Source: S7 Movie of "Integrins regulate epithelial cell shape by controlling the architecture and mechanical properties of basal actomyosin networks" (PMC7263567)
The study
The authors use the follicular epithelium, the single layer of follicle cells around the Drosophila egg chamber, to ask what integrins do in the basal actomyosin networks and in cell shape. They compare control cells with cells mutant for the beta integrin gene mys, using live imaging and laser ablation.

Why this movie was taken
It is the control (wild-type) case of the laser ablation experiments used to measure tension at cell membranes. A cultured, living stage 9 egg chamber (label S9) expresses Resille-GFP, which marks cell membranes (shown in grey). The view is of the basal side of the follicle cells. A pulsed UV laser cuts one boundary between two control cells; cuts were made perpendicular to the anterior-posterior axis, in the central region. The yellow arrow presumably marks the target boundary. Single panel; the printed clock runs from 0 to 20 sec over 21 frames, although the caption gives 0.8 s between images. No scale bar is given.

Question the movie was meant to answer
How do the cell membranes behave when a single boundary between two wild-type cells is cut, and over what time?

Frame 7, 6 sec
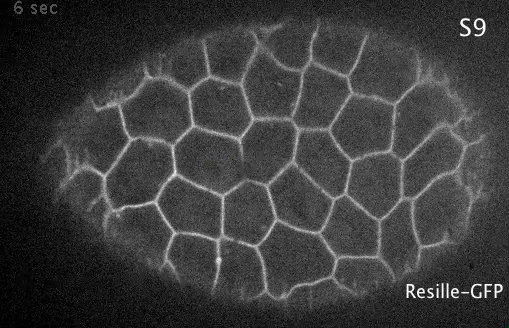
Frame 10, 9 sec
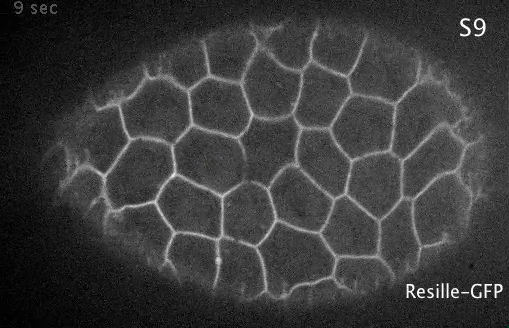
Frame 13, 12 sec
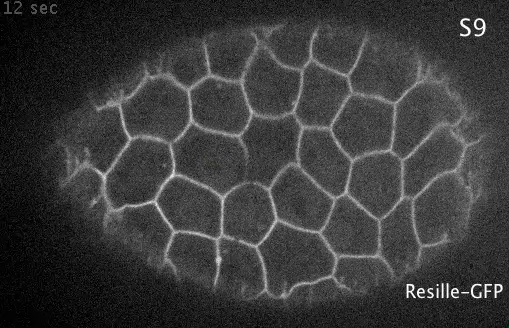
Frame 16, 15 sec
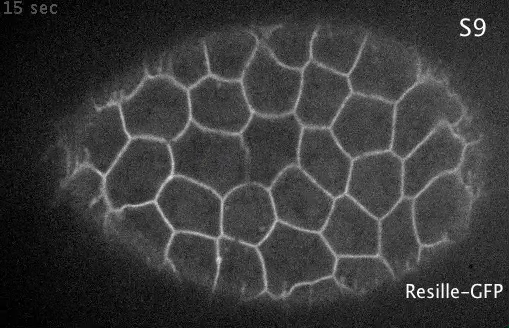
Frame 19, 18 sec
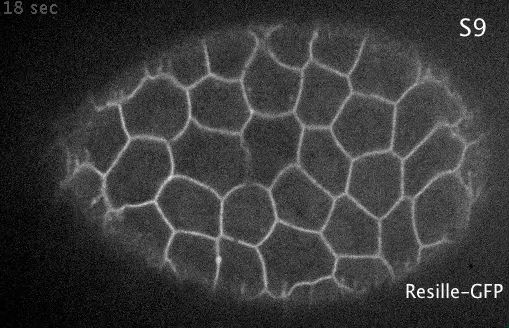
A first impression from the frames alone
Cutting one boundary makes both wounded cells spread at their corners while their edges bow inward. Frames: the outer corners of both cells move away from the cut, and combined basal area rises about 20% by the notes' measurement. The borders between the corners curve into the pair, and the neighbours' boundaries that meet the corners shorten. Known: releasing a single line tension should mainly separate its two vertices, and a cell that only loses pressure should tend to shrink. Inference: the cut probably removes resistance of the whole basal cortex as well as pressure, so vertex separation here would mix medial basal network tension with line tension. That matters for how the assay is read when wild-type and mys cells are compared.

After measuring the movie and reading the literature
Cutting one cell border relaxes both cells
When a laser cut the border between two fly follicle cells in one wild-type movie, both whole cells spread by about a fifth over the following frames, all nine of their outer corners moved outward and their edges bowed inward, so most of the late opening at the cut goes with relaxation of both cells, while what caused that relaxation was not tested.

What is missing comes first: no cytoskeletal marker was imaged, no medial puncture exists, and only one wild-type cut is available. The cause is therefore inferred, and the description covers one wild-type and one mys pair.

A bond cut is usually read as a local event: sever one border and watch its ends part. In this movie the response involves both whole cells. Before the cut (frames 5 to 6) the pair's area is constant to 0.1%; afterwards it climbs to +19.7%, with both cells growing. Nine of nine outer corners move outward by 3-7 px, nine of nine radial borders shorten, and six of six scored edges bow inward, one only slightly. Drift is small and edge sharpness unchanged, although the pair's outline dims, so a local depth change is not fully excluded.

Pressure loss alone would shrink cells. Corners moving out along shortening borders suggest instead that both cells lost contractile resistance and the tensed tissue stretched them. Both cells also dim, which fits wounding but equally membrane stretch. Cortical belt and medial network cannot be told apart. The mys pair dilates by 17.9%, a weak argument against a specifically medial source, as mys cells have reduced stress fibres.

Does it matter for the assay? A uniform deformation fitted to the remote corners predicts 7.0 of the 11.3 px late opening, but only 0.1 px at the first post-cut frame, and leaving out any corner changes little. In S8 it predicts 4.5 of about 7 px late. So the late curve (Fig 3D) is mixed, while the paper's main measure, velocity at 0.8 s, looks largely safe in S7. In S8 this could not be checked: the upper vertex vanishes at the cut. These two movies also do not show the faster mys recoil that the paper reports from 14 cuts each, as a reviewer remarked.

The paper states that membrane and cortical cytoskeleton are cut and tension relaxes, but measures only the two vertices; Fig 3A stops at 0.8 s. Medial contributions to bond recoil are published in Xenopus, and DV-biased basal tension in this tissue. A wing-disc precedent that I recall could not be found.

Verdict: observation real, interpretation partly supported, a new case of a known kind. The decisive test is tracking all corners in the authors' existing cuts, plus border-sparing medial punctures with labelled myosin.

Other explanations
1. Single-edge line-tension release alone (about 8%). It separates the cut vertices and disturbs others a little. Against: 9 of 9 remote corners outward and 20% pair growth.
2. Membrane rupture with pressure loss as sole cause (about 18%; likely a contributor). For: both cells dim, right 70 to 54, left 66 to 57, neighbours by a few grey levels; 6 of 6 scored edges bow in. Against: pressure loss alone should shrink the pair (established mechanics). Dimming could also be basal membrane stretch or bleaching.
3. Local change in depth of the basal surface (about 7%). Against: unchanged edge width, 9 of 9 radial borders shortening. For: the pair outline dims by 18% against 4% elsewhere. A single plane cannot exclude it.
4. Segmentation or drift artefact (under 2%): flat before the cut, remote cells stable.
5. Cavitation push: not supported; edges bow inward and growth lasts about 15 frames.

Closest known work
Nearest opened: PMC6424563 (Xenopus anillin). Same: bond recoil depends on medial-apical actomyosin as well as junction tension, and cutting medial actin expands the cell surface. Differs: apical, vertebrate, expansion measured after medial cuts. Left as new: measured dilation of the two flanking cells after one basal bond cut in follicle cells, and its share of the late vertex gap (one wild-type movie).
PMC7174421 (opened): S9 basal medial cuts, DV recoil 0.22 um/s, AP 0.01 um/s; same tissue, different target.
PMC11001887 (opened): basal medial ablation at two phases; no bond cut found.
PMC4995041 (opened): wing-disc bond cuts, vertex displacement; vertex model with bond tension plus perimeter elasticity; no flanking-cell area found.
PMC6787039 (opened): opening velocity taken as proportional to junction tension.
PMC10366990 (opened): recoil protocol, nothing relevant found.
From memory, untested: Farhadifar et al. 2007, wing-disc bond cuts compared with a vertex model, I think including area changes and contractility loss in both cells; not found by search. If so it is the closest precedent.

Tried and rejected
Drift, blur and segmentation noise: rejected. Dimming as a measure of leakage: dropped as ambiguous. Wild-type versus mys difference in dilation: none clear, n=1 each. Faster first-frame opening in S8 than S7: not seen; the S8 gap reads +1.1 then +6.6 then +2.7 px because the top vertex vanishes and is mis-tracked at frame 7, and compression smears the site. My first statement that bowing holds on only some edges: corrected after scoring edge 12 and averaging frames. Pair-outline dimming counts towards a depth change and is kept as such. Literature searches: checks.

